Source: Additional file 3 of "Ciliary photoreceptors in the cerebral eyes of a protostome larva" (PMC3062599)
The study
The authors examine the structure and gene expression of the larval eye spots of the brachiopod Terebratalia transversa, and test whether embryos at an earlier stage, before eye spots are present, change their behaviour in light.

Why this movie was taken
It is the recording made before the directional light is switched on, for comparison with recordings during and after it. Many live, unlabelled, ciliated middle gastrula stage embryos are in a round chamber 1.7 cm across, on a stereo microscope. The chamber was agitated beforehand. Only red-filtered transmitted light from below is on; the cold white lamp, which lights the chamber from its left side in the later recording, is off. Single greyscale view, no fluorescent marker. Images were taken at two frames per second; the clock at top left (hours:minutes:seconds) runs from 15:17:37 to 15:19:37, about 2 min. The movie plays 5× faster than real time. No scale bar.

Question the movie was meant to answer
Without directional light, how do the embryos move, and how are they distributed between the two sides of the chamber?

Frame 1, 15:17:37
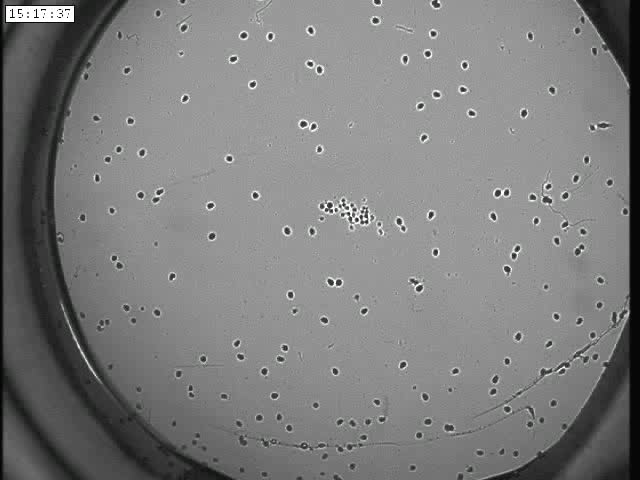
These are middle gastrulae of the brachiopod Terebratalia, each a small body of cells still internalising its endoderm and already covered by a ciliated outer epithelium. The beating cilia push water backward and drive the embryo forward; ciliated embryos of this kind typically rotate as they swim. Eye spots have not yet formed, so any steering by light would have to rely on simpler machinery. One possibility is that photosensitive cells adjust their own ciliary beat, or that of their neighbours, without a dedicated eye. Here, dim red transmitted light from below gives no sideways cue and is presumably used because it stimulates the embryos little, so this recording measures undirected swimming. One caution: this clock is about 26 minutes later than that of the directional-light recording (14:51:55), and the heap and strands lie in the same places in both. These embryos have therefore probably met the lamp already and been left largely undisturbed since.

At the start the embryos are scattered singly or in close pairs, about 86 to the left of the chamber's midline and 88 to the right, though the spread is patchy. Many are oval, roughly 0.2 by 0.14 mm, which fits the elongation along the future head-to-tail axis reported for this stage (PMC3314550). The tight central heap contains mostly smaller round bodies, probably arrested eggs or fragments, and long strands hold other particles. One still frame cannot show who is swimming.

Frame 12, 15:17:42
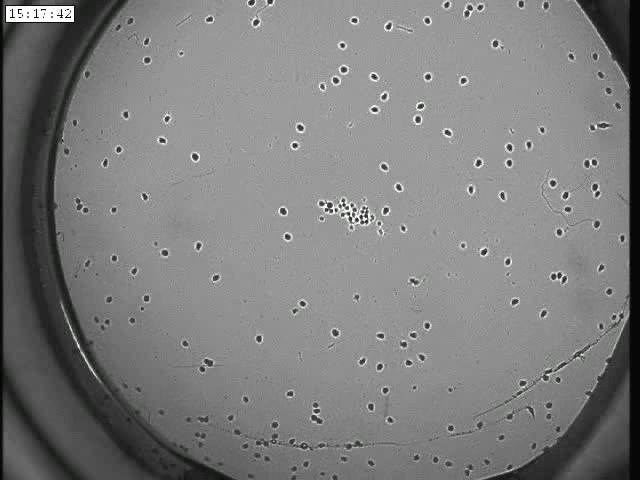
The free gastrulae are swimming actively. Those I can follow move smoothly without stopping, roughly 0.3–0.5 mm per second judging by the chamber's width, or a couple of body lengths each second. Steady ciliary beating over the epithelium would give this kind of gliding, with slight sideways wobble that may reflect rotation. Two embryos touching just below the central heap part: one swims up past the heap's right end while its partner moves away, so at least some close pairs are brief encounters.

Headings are not wholly random. Many embryos right of the heap travel upward, those above it leftward, and some to its left downward, hinting at a loose anticlockwise circulation. Residual swirl from the agitation could add to this, as could a shared turning bias; five seconds cannot separate them. The heap and strands stay put, supporting inert, settled material, though they would not reveal flow higher up. Embryos still occupy both halves, with no one-sided gathering.

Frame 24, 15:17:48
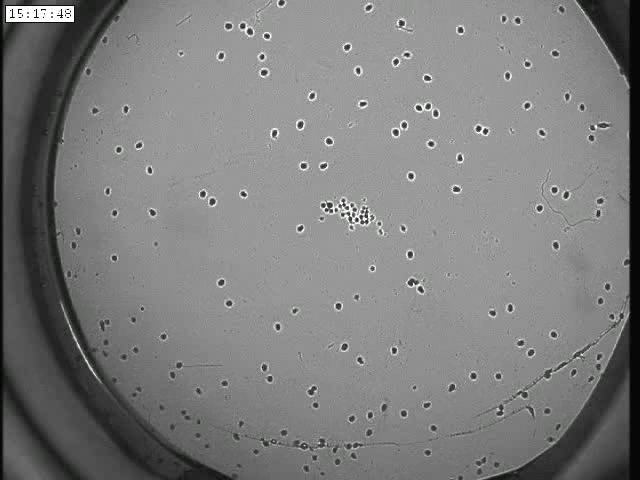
The gastrulae keep swimming steadily, and the loose circulation around the heap persists: a group near the upper margin glides leftward, embryos above the heap arc up and left, and one beside the heap's left end travels downward. About two in three moving embryos follow it. Single courses also bend to the embryo's own left, by about 4 degrees per second on average, which suggests a shared turning bias more than leftover swirl. Pure bulk flow looks less likely too because a small body passes leftward just below the heap, against the expected circulation, at about 0.4 mm per second.

My earlier impression of uninterrupted motion needs a limit: one full-sized embryo above and left of the heap stays in place throughout while its neighbours pass. It is not inert, because it swings by about 0.15 mm between successive images. Its cilia are probably beating while something, perhaps contact with the floor, keeps it from leaving.

Swimmers touch and separate without building lasting groups, so there is little sign of mutual attraction. Both halves hold nearly equal numbers.

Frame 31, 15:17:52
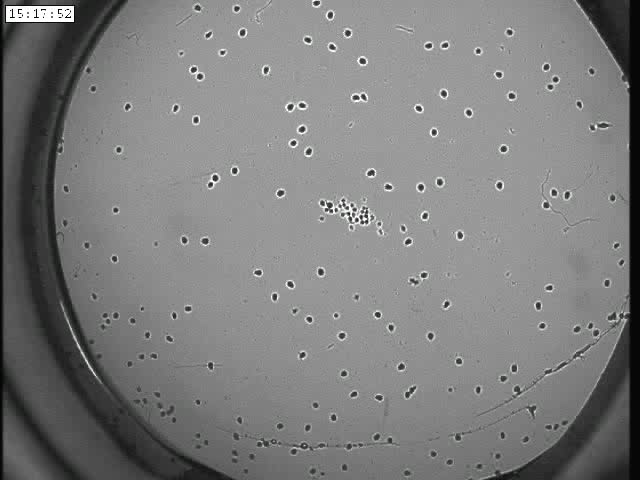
Self-propulsion now shows more clearly, because gastrulae swim opposite ways through the same patch of water. Two embryos meet just above the heap and part in opposite directions: one crosses rightward at about 0.5 mm per second, against the loose circulation, while the other moves left and down. At the heap's right end, another pair overlaps briefly and leaves up and down. A single current could not carry both members of a pair this way, unless they lie at different depths. More likely each embryo's ciliary beat sets its own course, with any residual swirl only adding a bias.

That bias remains: the upper group still glides leftward, and a pair left of the heap travels downward. At least two full-sized bodies toward the left-hand wall stay put, probably resting on the floor or beating weakly. Other embryos pass over the debris below the heap without sticking. Both halves remain occupied, so this activity is mixing the population rather than gathering it on one side.

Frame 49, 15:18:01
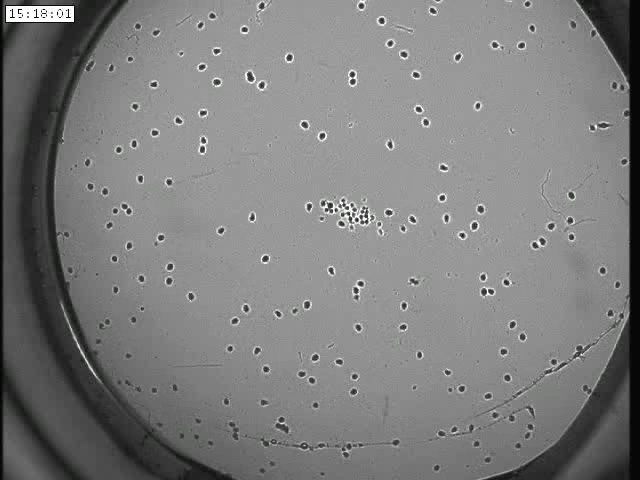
The gastrulae keep driving themselves, and opposing courses now hold for longer. Two pass just above the heap: one continues rightward in a nearly straight line for about 4 seconds at roughly 0.6 mm per second, while the other skirts the heap leftward and moves on without sticking. Another swims up and left from below, against the loose anticlockwise drift, and reaches the heap's lower edge. Steady ciliary thrust explains these courses better than residual swirl. The bias itself persists, with a touching pair above the heap gliding leftward and gradually separating.

The full-sized embryo that stays put above and left of the heap swings back and forth by about three-quarters of its length. Its long axis lies mostly across the swing and turns steadily with it, so the simplest reading is that it swims in a tight circle about 0.15 mm across. A turn each second would mean roughly 0.5 mm per second along the path, as fast as its free neighbours, so its cilia are probably working.

The left half has filled, mainly in its interior and toward the upper left, and now holds about four embryos for every three on the right. Individual crossing courses brought them there, so this is uneven mixing with no obvious directional cue.

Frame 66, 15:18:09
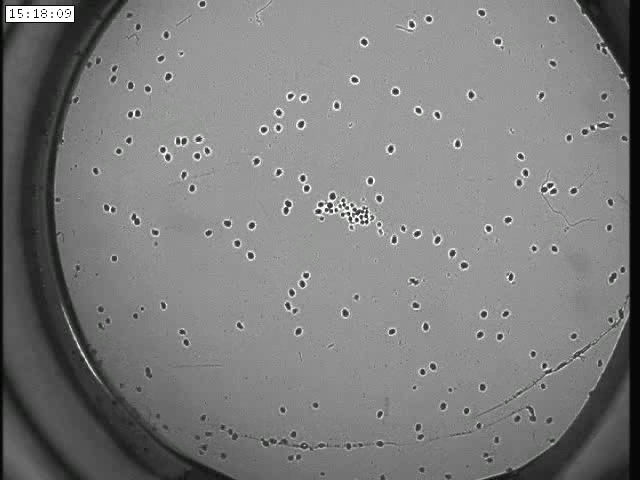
The gastrulae keep mixing under their own ciliary power, and their contacts stay brief. Beyond the heap toward the upper left-hand wall, three or four embryos bunch until they overlap, then loosen within about 3 seconds while drifting downward. A touching pair nearer the heap also travels down and separates. Crossing paths probably explain the looser group now in this region, with no sign of adhesion.

The embryo that stays put above and left of the heap keeps up its tight circling, swinging about 0.15 mm between images but gaining no ground, while neighbours pass it leftward at roughly 0.5 mm per second. A steady current carrying those neighbours would be expected to shift it, unless it is held at the floor, so it gives only a partial check on flow.

The loose anticlockwise bias weakens but persists, in a little under six of every ten moving embryos. For most of this interval the left half holds about four embryos for every three on the right, as arrivals fill the upper left; the numbers come close to even only at the end. Patches on this scale can therefore build and start to fade without any light from the side.

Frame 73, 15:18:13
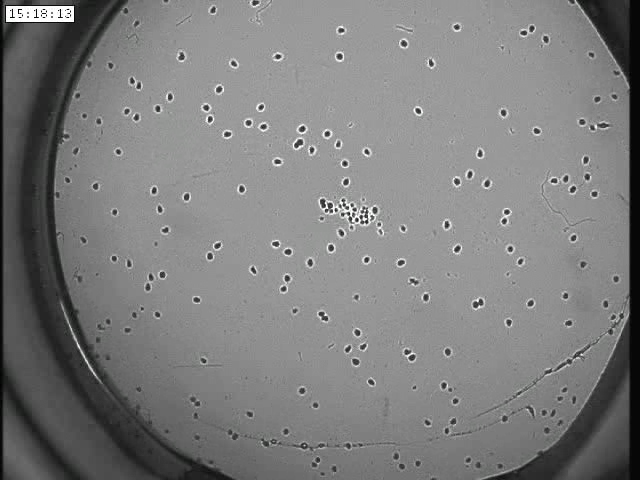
The gastrulae are swimming apart under their own ciliary thrust. The cluster of about nine embryos between the heap and the upper left-hand wall has dissolved within about 4 seconds. One embryo leaves rightward at about 0.5 mm per second, crossing embryos that glide left; another climbs up and slightly right, while several move down at about 0.4-0.5 mm per second. Such divergence from one patch is hard to explain by a single current, and it supports the view that the group was crossing paths rather than adhesion. Just outside the heap's left end, three embryos touch for about a second, then separate.

The stationary embryo above and left of the heap still jumps between opposite sides of one small spot from image to image. That fits a tight circle swum about once per second, although two images per second catch only two points per turn, so they give neither the sense of the circling nor a certain rate.

Leftward gliding above the heap continues, so some anticlockwise bias remains. The left half again holds about five embryos for every four on the right, a loose excess spread over many separate swimmers rather than a crowd.

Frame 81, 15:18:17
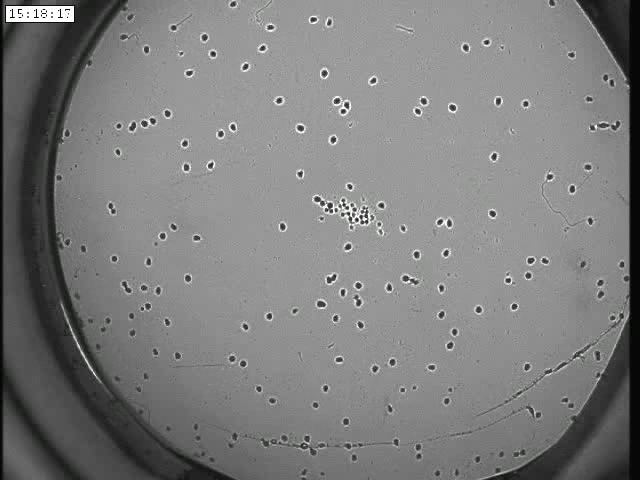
The gastrulae keep swimming under steady ciliary thrust, and this interval fills in more of the anticlockwise pattern. One embryo left of the heap travels down and rightward at about 0.5 mm per second, and a touching pair and others below it also move rightward, while an embryo above the heap heads up and left at a similar speed. The direction thus changes with position around the heap. Single courses bend the same way, about 3.5 degrees per second to the embryo's own left, which favours a shared turning bias over a current.

Individual courses still depart from the pattern: two embryos above the heap swim down toward it, one ending close against its left end after a short leftward arc.

As the group above the heap thins, a looser group of about eight forms below it, where embryos arrive by different paths. This again looks like converging traffic rather than attraction. The stationary embryo keeps circling in place without net travel. The left half still holds about four embryos for every three on the right, so a moderate one-sided excess has now lasted most of half a minute without light from the side.

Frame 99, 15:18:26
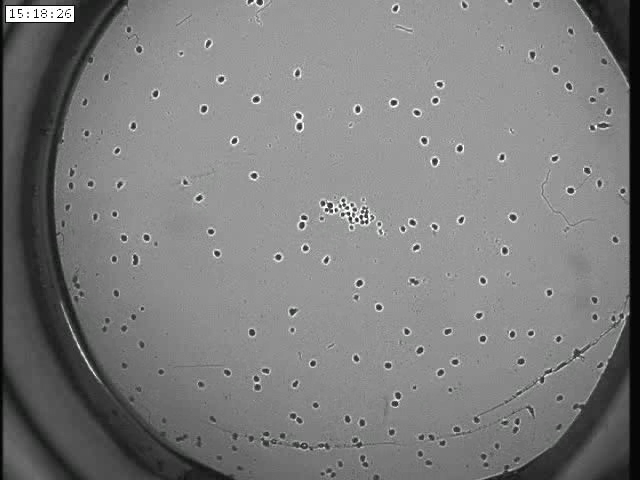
The gastrulae keep swimming under their own ciliary thrust, and touching the heap does not trap them. The embryo that had come up against the heap's left end pulls clear within about 2 seconds and heads left and down with a second one beside it. At the opposite end, another brushes the trailing small bodies, then travels left and down beneath the heap at about 0.4 mm per second. That course runs against the anticlockwise bias, which embryos farther left still follow as they move downward.

The group below the heap has broken up, much of it after shifting downward rather than rightward around the heap. This again suits individual courses crossing better than attraction. Above and right of the heap, three embryos meet and part in under 2 seconds.

The stationary embryo still circles in place and ends with a neighbour touching it; whether they stay together is not yet known. The left-hand excess fades over this interval, and the two halves end almost exactly even, about 85 embryos on each side. Nothing held the extra embryos on the left once their courses carried them on.

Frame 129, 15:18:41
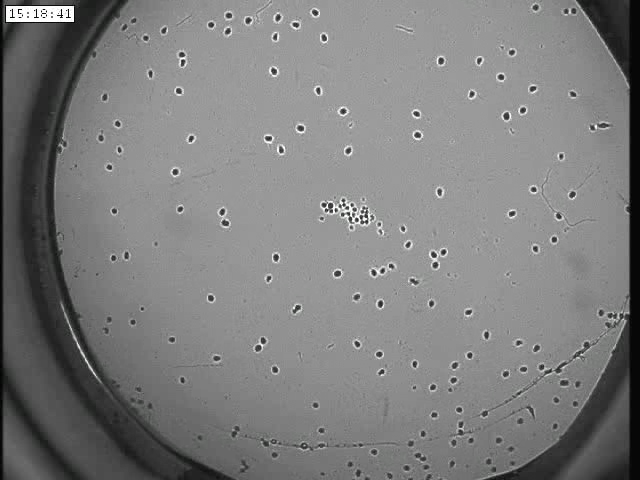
The gastrulae keep redistributing under ciliary propulsion, and contact still does not bind them. The neighbour that touched the stationary embryo is gone within a few seconds, while that embryo goes on circling in almost the same place even as others pass close by. Its lack of progress therefore needs a cause of its own, such as being held at the floor or a beat that turns it too tightly to leave.

Just inside the long strand on the lower right, about six to nine embryos bunch for several seconds, then spread out. Two triplets appear below and right of the heap only at the end, so their persistence is untested.

On a larger scale, embryos thin out along the left wall and lower-left margin, while about nine now occupy the upper margin left of centre. The balance between the halves reverses: the right, fullest in its lower part, now holds about four embryos for every three on the left. The anticlockwise bias probably contributes, since it carries embryos from the lower left across the bottom to the right, although I cannot trace every route.

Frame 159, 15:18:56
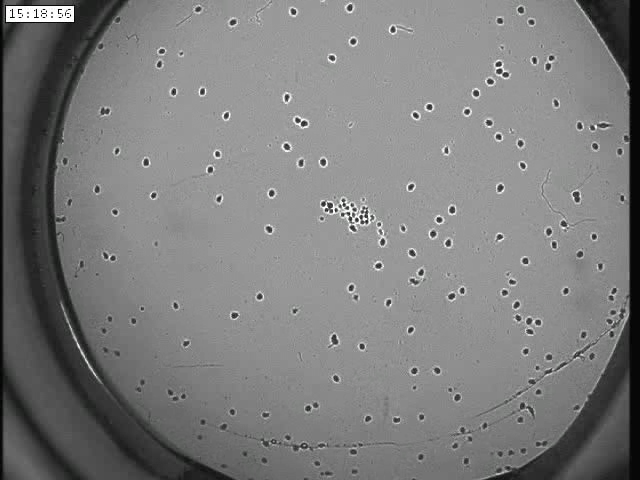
The gastrulae keep swimming independently, and the anticlockwise bias survives. Just right of the heap, a loose group of about five appears to move upward together at roughly 0.4 mm per second, then spreads out, and the upper right interior fills. More than a minute into the recording, leftover swirl is a weaker explanation: in water a few millimetres deep, drag from the floor should stop it within tens of seconds. Courses also bend to the embryo's own left by nearly 3 degrees per second, so a shared turning bias, perhaps from an asymmetric ciliary beat, now seems the likelier cause.

The two triplets left untested earlier come apart within about 5 seconds. Inside the lower-right strand, a tight foursome opens within about 2 seconds, and another forms almost in the same place by the end, again suggesting crossing traffic rather than adhesion.

The right-hand excess peaks near 15:18:48, when it holds nearly nine embryos for every five on the left, with many near the lower-right margin. It has eased to about three for every two by the end. That unevenness arises without directional light, so it belongs to the variation of undirected swimming.

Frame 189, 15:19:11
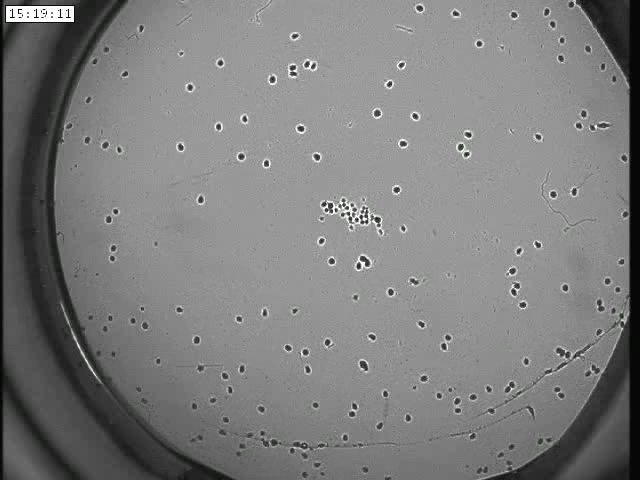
The gastrulae keep remixing under ciliary thrust, and the right-hand excess eases. Embryos largely leave the water just right of the heap and the mid-left interior, while the lower interior fills. The halves are almost even near 15:19:07, and the right ends with about five embryos for every four on the left. At roughly 0.4-0.5 mm per second, an embryo holding its course could cover 6-7 mm in these 15 seconds, over a third of the chamber. Such patchiness can therefore arise and fade without any light cue, and a real light response would have to outlast it.

Contacts remain brief. The foursome inside the lower-right strand opens within about 2 seconds, and two embryos brushing the heap's lower left edge are clear of it within about 3. Another, which came along the heap, has rested against its right end for at least 3 seconds, and three have just met below it; whether these last is untested. Routes cross in several directions, yet the anticlockwise bias is at least as strong as before, with nearly two in three moving embryos following it.

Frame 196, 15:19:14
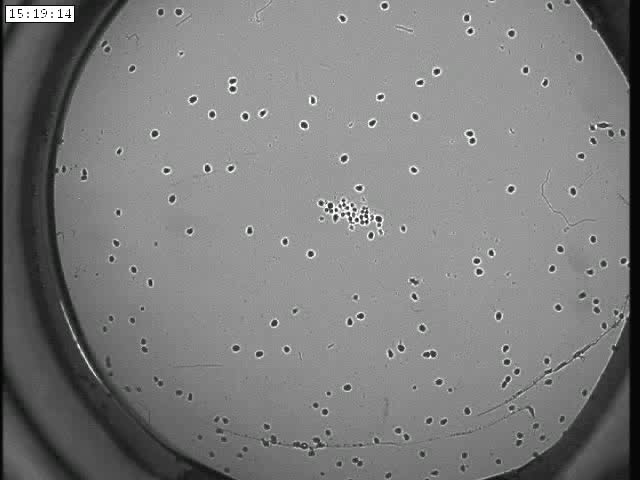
The gastrulae keep swimming under ciliary thrust, and the anticlockwise bias is clear. Four embryos up and left of the heap shift left and down at about 0.5 mm per second, while two left of the heap travel downward. Courses still bend mostly to the embryo's own left, so a shared turning bias fits better than weak convection.

The trio just below the heap opens within a second, and one embryo swims up and left against the heap's lower edge. Not every contact is so short: the body at the heap's right end has now stayed about 7 seconds, so it may be lodged or settled. Above and right of the heap, one of three embryos leaves left and down, while two remain in close contact, shifting by about a body length. Another full-sized embryo nearby and one beside the right-hand thread make no headway. Weak beating or floor contact could explain these, without requiring attraction.

The right still holds slightly more, about six embryos for every five on the left.

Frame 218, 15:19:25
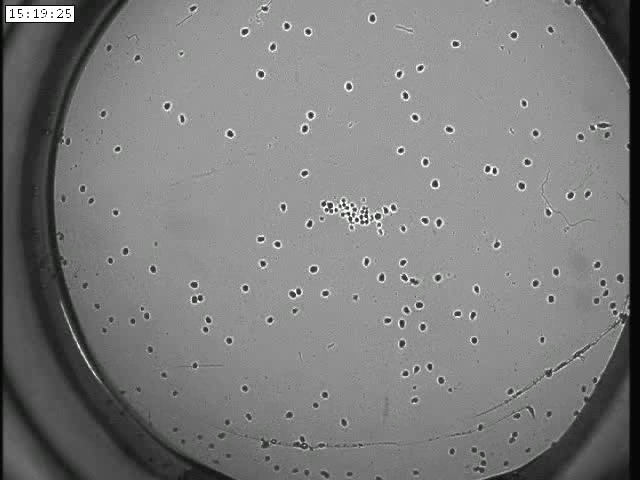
The gastrulae keep mixing under ciliary thrust, and the body at the heap's right end shows it was not permanently lodged. After roughly 12 seconds there it pulls away to the right at about 0.25 mm per second and swims clear, so it was probably a live embryo held up against the debris. By the end, others line up against the same end, their persistence untested. The close pair above and right of the heap also separates within about 4 seconds.

Two full-sized embryos still make no real headway, but in different ways. The one above and left of the heap keeps circling tightly, while the one above and right holds one orientation and barely creeps, as two neighbours meet it and leave within about 3 seconds. Contact therefore does not trap visitors. Steady circling implies working cilia in the first; the second may be beating weakly or stuck to the floor.

Left of the heap, embryos appear to travel downward, emptying the mid-left and filling the lower interior, consistent with the anticlockwise bias. About fifteen now gather loosely below and right of the heap, but the halves are closer to even, with a slight right-hand excess.

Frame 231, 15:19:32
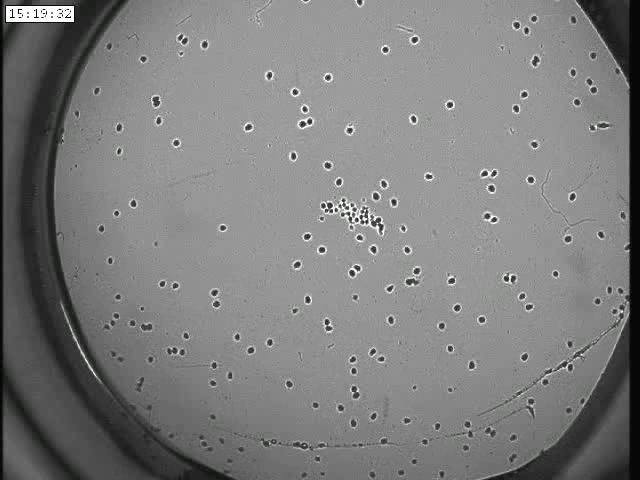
The gastrulae keep swimming and remixing under ciliary thrust, and contact with the heap again fails to hold most visitors. Those lined up against its right end mostly leave within about 2 seconds, heading down beneath it. One or two larger bodies still overlap that end, but I cannot separate live embryos from debris there.

Above the heap, two embryos swim down side by side, then diverge, one veering left and the other going nearly straight down. A third crosses down and rightward toward the heap at about 0.4 mm per second, against the usual leftward drift. Each embryo's own ciliary beat explains such courses better than one current, although others nearby still glide left, so the anticlockwise bias remains weakly visible.

The loose gathering below and right of the heap thins, while the water left of the heap is nearly empty and embryos line the lower left. The stationary embryo above and left of the heap still makes no headway, with a neighbour touching it at the end. The right half keeps only a slight excess.

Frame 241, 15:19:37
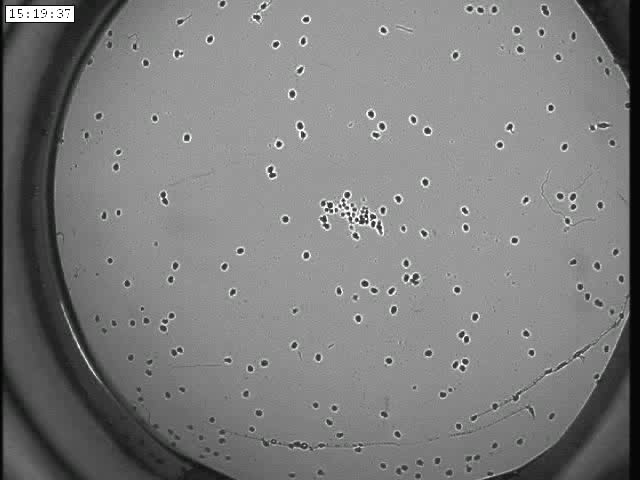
The gastrulae are still swimming on separate courses at the end. Two slip leftward beneath the heap, against the anticlockwise bias, while another approaches its lower-left edge from farther out. Such traffic, with a pair coming down and left from above, partly refills the nearly empty water left of the heap. Several embryos touch the heap's lower edge, a few of them too recent to call trapped, while two bodies at its right tail stay throughout this interval.

The embryos above left and above right of the heap make no headway while neighbours come and go, the first still circling tightly and the second almost motionless. Just left of the latter, three swimmers have newly converged.

The halves are now nearly even, about 96 embryos on the right and 88 on the left. Across these two minutes an excess has built and faded first on the left, then on the right, so undirected ciliary swimming mixes the population without holding it on one side. The weak anticlockwise bias is best explained by a shared leftward turn of individual courses, with at most a small contribution from flow. A response to light would need to exceed these fluctuations and persist.

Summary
The middle gastrulae are slightly elongated ciliated embryos, about 0.2 mm long, with no eye spots. Ciliary beating over the outer epithelium probably drives them; individual cilia are not resolved. Most swim without stopping at about 0.3–0.5 mm per second, swaying slightly from side to side. At 15:17:37 they are patchily scattered, about 86 left and 88 right of the midline. From 15:17:52, neighbours cross the same water in opposite directions, favouring self-propulsion over a single current. About six in ten moving embryos run anticlockwise around the chamber throughout, because single courses bend leftward. Contacts usually last a few seconds, and groups form and dissolve (15:18:09–15:18:13), with no sign of lasting adhesion. One body stays at the heap's right end for about 12 seconds, then leaves (by 15:19:25). The left half is fuller from about 15:17:52 to 15:18:25, at most four to three. The right then becomes fuller, peaking at nearly nine to five near 15:18:48, and this fades to near evenness by 15:19:37.

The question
Without directional light, most embryos swim continuously on individual, crossing courses, and they occupy both sides. Averaged over the two minutes, the sides hold about 79 on the left and 85 on the right, but single moments range from a left excess to a strong right one. One snapshot could therefore mislead; by comparison, the left stays fuller throughout the directional-light recording. Counts are approximate, about an eighth of the chamber is out of view, and two minutes in one chamber cannot exclude a slight side preference.

The order of recordings needs care. This clock runs about 26 minutes after the directional-light recording (14:51:55), with the same undisturbed debris, and the file supplied as the recording after illumination is identical frame for frame. These embryos had therefore probably been exposed to the lamp, so this movie shows undirected swimming but may not be the untouched "before" state.

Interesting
Embryos bend to their own left, as seen in the image, by about 3 degrees per second. Inner swimmers do so equally whether circling clockwise or anticlockwise, with matched speeds, and the same bend appears under the lamp. I am fairly sure this is the embryos' own turning, perhaps from an asymmetric ciliary beat or from spinning near a surface, with little flow. A full turn would take about two minutes. Tracking with passive beads, and at different depths, would test this.

Two full-sized embryos stay almost in place in different ways. The one above left of the heap most likely swims a circle about 0.15 mm across once per second, close to normal speed; an embryo does the same at that spot in the directional-light recording. The one above right keeps nearly one orientation for most of the movie and creeps about 0.4 mm in two minutes. Tethering, floor contact or a faulty beat could be involved. High-speed imaging of cilia would test this.

Several bodies line the heap's edge at 15:19:37, more than at the start. Embryos may linger against surfaces, although earlier visitors mostly left and chance is possible. I have low confidence. Measuring contact times against live, fixed and inert heaps in longer recordings would test it.

